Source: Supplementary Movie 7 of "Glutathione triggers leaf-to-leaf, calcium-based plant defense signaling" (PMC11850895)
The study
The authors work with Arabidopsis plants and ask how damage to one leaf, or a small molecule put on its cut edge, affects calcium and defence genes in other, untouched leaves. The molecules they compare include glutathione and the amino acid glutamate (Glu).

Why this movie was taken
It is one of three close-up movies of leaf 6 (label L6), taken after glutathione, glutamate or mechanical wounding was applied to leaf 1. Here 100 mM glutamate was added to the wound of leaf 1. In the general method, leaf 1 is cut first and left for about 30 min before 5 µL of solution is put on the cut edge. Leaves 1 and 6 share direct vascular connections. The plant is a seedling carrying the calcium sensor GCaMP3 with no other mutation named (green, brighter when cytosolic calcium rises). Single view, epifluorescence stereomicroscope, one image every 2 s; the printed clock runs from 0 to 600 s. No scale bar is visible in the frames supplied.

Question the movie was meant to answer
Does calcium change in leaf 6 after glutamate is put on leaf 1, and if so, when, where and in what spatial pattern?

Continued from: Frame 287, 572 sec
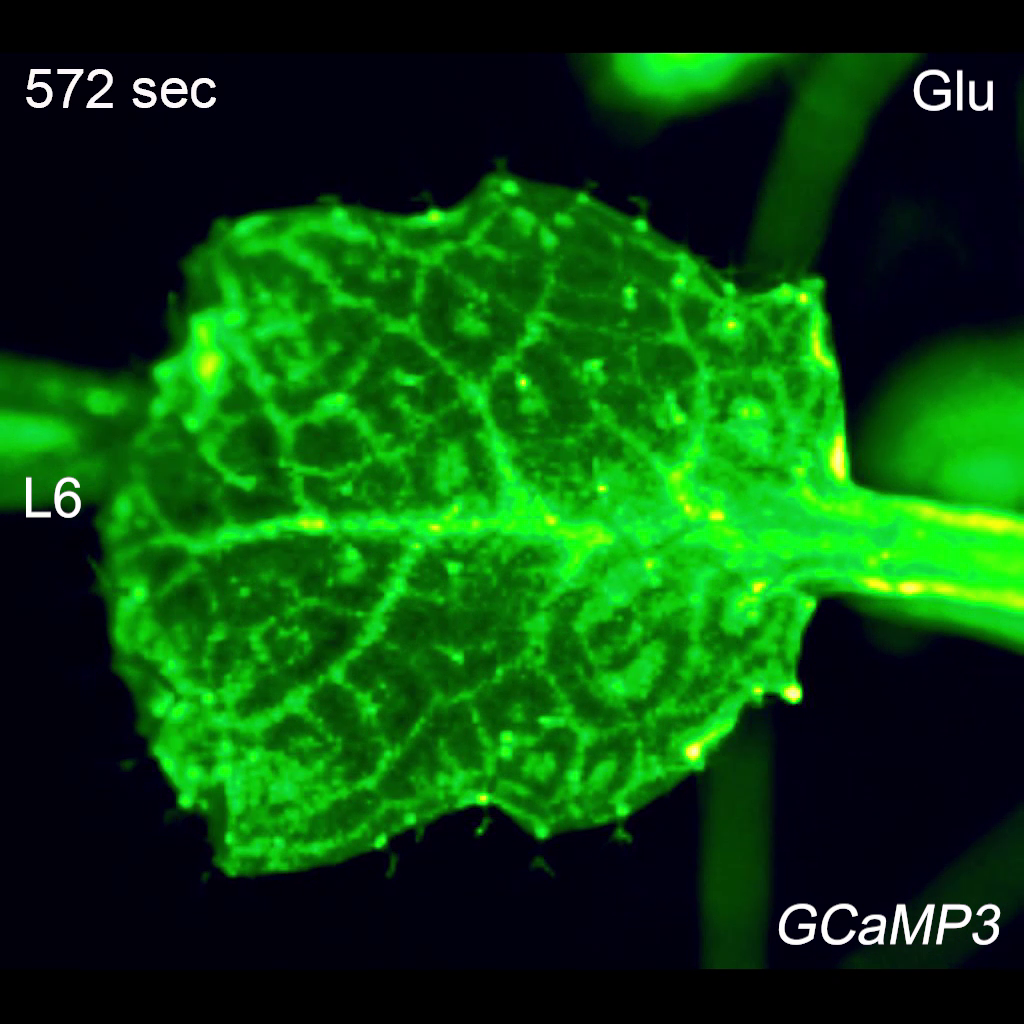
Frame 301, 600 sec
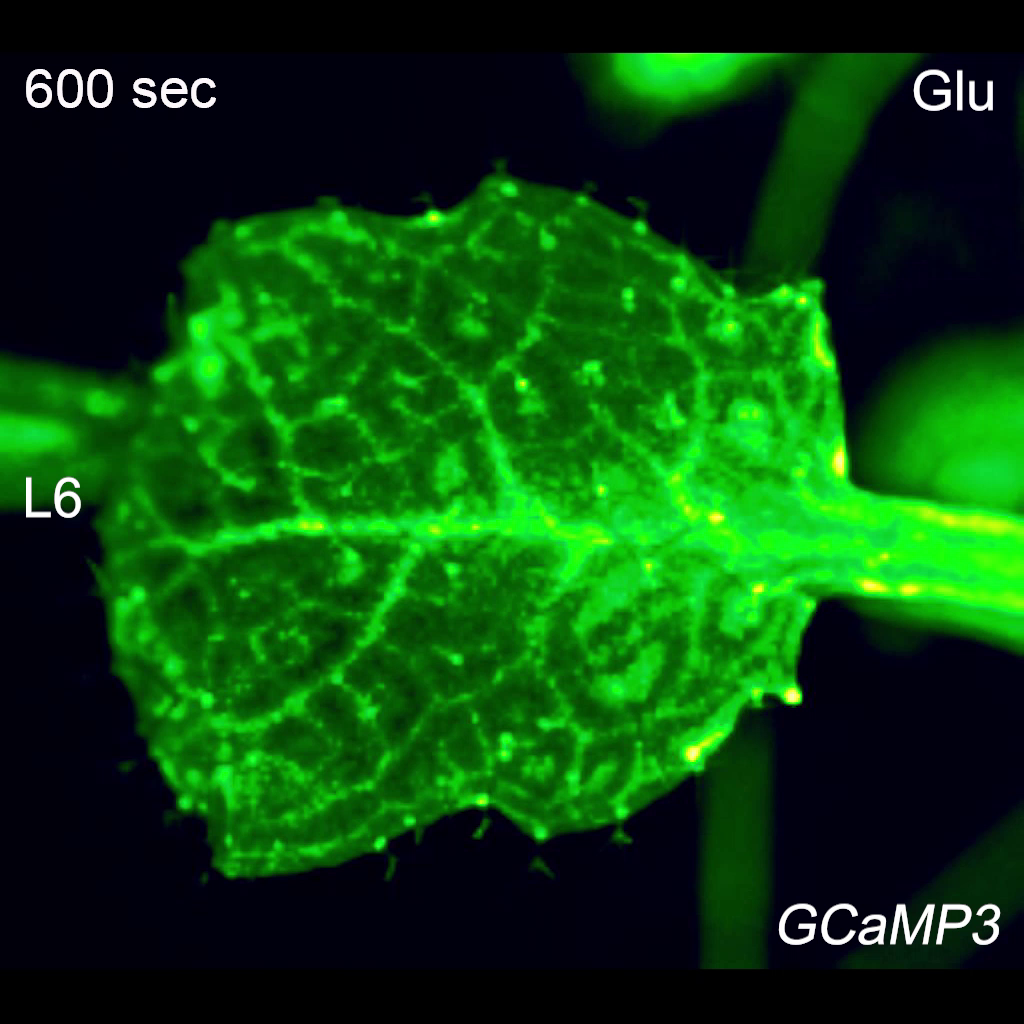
Leaf 6 continues to clear calcium to the end of the movie, fastest in the distal blade. GCaMP3 falls gradually in the distal corners and mesophyll, by about a fifth from 580 to 600 s in the distal blade but less than a tenth at the base, and the distal veinlets thin further, some breaking into faint beads. Unrelated stems hold nearly steady over these seconds, so this is real recovery: pumps are probably still outpacing entry in the cells around the finest veins. The intense core of the distal marginal patch also fades to a few moderate spots, so it too was mostly a slow-clearing calcium elevation.

The midvein and basal side veins stay distinct, and several curved patches persist in the basal mesophyll. The petiole edges lose some intensity but remain highest, keeping the base-to-tip difference in recovery.

No third rise begins. The blade of leaf 6 therefore responded from about 224 s, first along veins from base toward tip and then into mesophyll, with a second, weaker rise in the distal blade from about 400 s. At 600 s the leaf has still not regained its resting state.

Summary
Leaf 6 shares vascular connections with treated leaf 1, so a mobile signal can reach its veins and open calcium channels in nearby cells; pumps and exchangers then clear the ion. GCaMP3 reports the cytosolic result. The blade of leaf 6 stayed near rest until about 220 s, apart from two distal patches, already active at clock zero, that faded by about 50 s. A neighbouring organ responded from about 110 s, and a strand along the flank of leaf 6's petiole from about 195 to 200 s. Side veins at the base of leaf 6 lit by 224 to 228 s, about two thirds of the vein network by 240 s, and nearly all but the distal margin by 256 s. Calcium then spread into mesophyll, slowing after about 286 s and closing inward as rings around the areas between veins. Recovery ran from tip to base and was strongest distally by 392 s. A weaker second rise, confined mainly to the distal blade, began about 400 s, while the basal half kept falling; mesophyll cleared from about 480 s. At 600 s the veins, basal blade and petiole remained above rest. GLR channels and an activator leaking from veins are plausible mechanisms, but untested here.

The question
Yes: calcium in leaf 6 rises strongly after glutamate is applied to leaf 1. The 000 and 096 s frames show rest; onset in the blade falls between 220 and 228 s. The 240 and 256 s frames show vein-first activation advancing from base toward tip and into finer veins; 286 to 316 s show mesophyll spread. The 468 s frame shows the distal second rise, and 600 s incomplete recovery.

The movie clearly answers whether, where and in what pattern, but timing only partly: leaf 1 is out of view and the moment of application is not marked, so true delay is unknown. One plant without a solvent control cannot prove that glutamate caused the rise. The companion close-up of leaf 6 after wounding shows a similar base-to-tip vein order and inward-closing rings, so these are not unique to glutamate; after glutathione, finer veins light while the midvein stays dark.

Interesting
1. The distal blade rises a second time from about 400 s, while the base keeps recovering. This could reflect persisting activator acting on vein cells that have regained excitability, or release within the distal blade. I am confident of the rise, unsure of its cause. Cutting the petiole would itself wound, so compare cutting after the first wave with uncut and cut-only plants, and image the petiole alongside.

2. Mesophyll calcium closes inward as rings while cells behind recover. This suggests delayed recruitment by diffusion or cell-to-cell relay; in other work, wound-triggered waves did not need open plasmodesmata (PMC9586480), which favours diffusion through the walls. I am confident of the pattern, but not the mechanism. Measure front position over time, compare glr3.3 glr3.6 mutants, and alter plasmodesmatal permeability; an apoplastic glutamate sensor would test leakage.

3. The neighbouring organ responds about 110 s before leaf 6's blade, suggesting unequal route length or sensitivity, and the petiole-flank strand about 25 s before it. Timing is clear; the identity of both and their link to leaf 1 are not. Whole-rosette imaging with marked application and solvent controls, compared with mapped vascular connections, would test this.

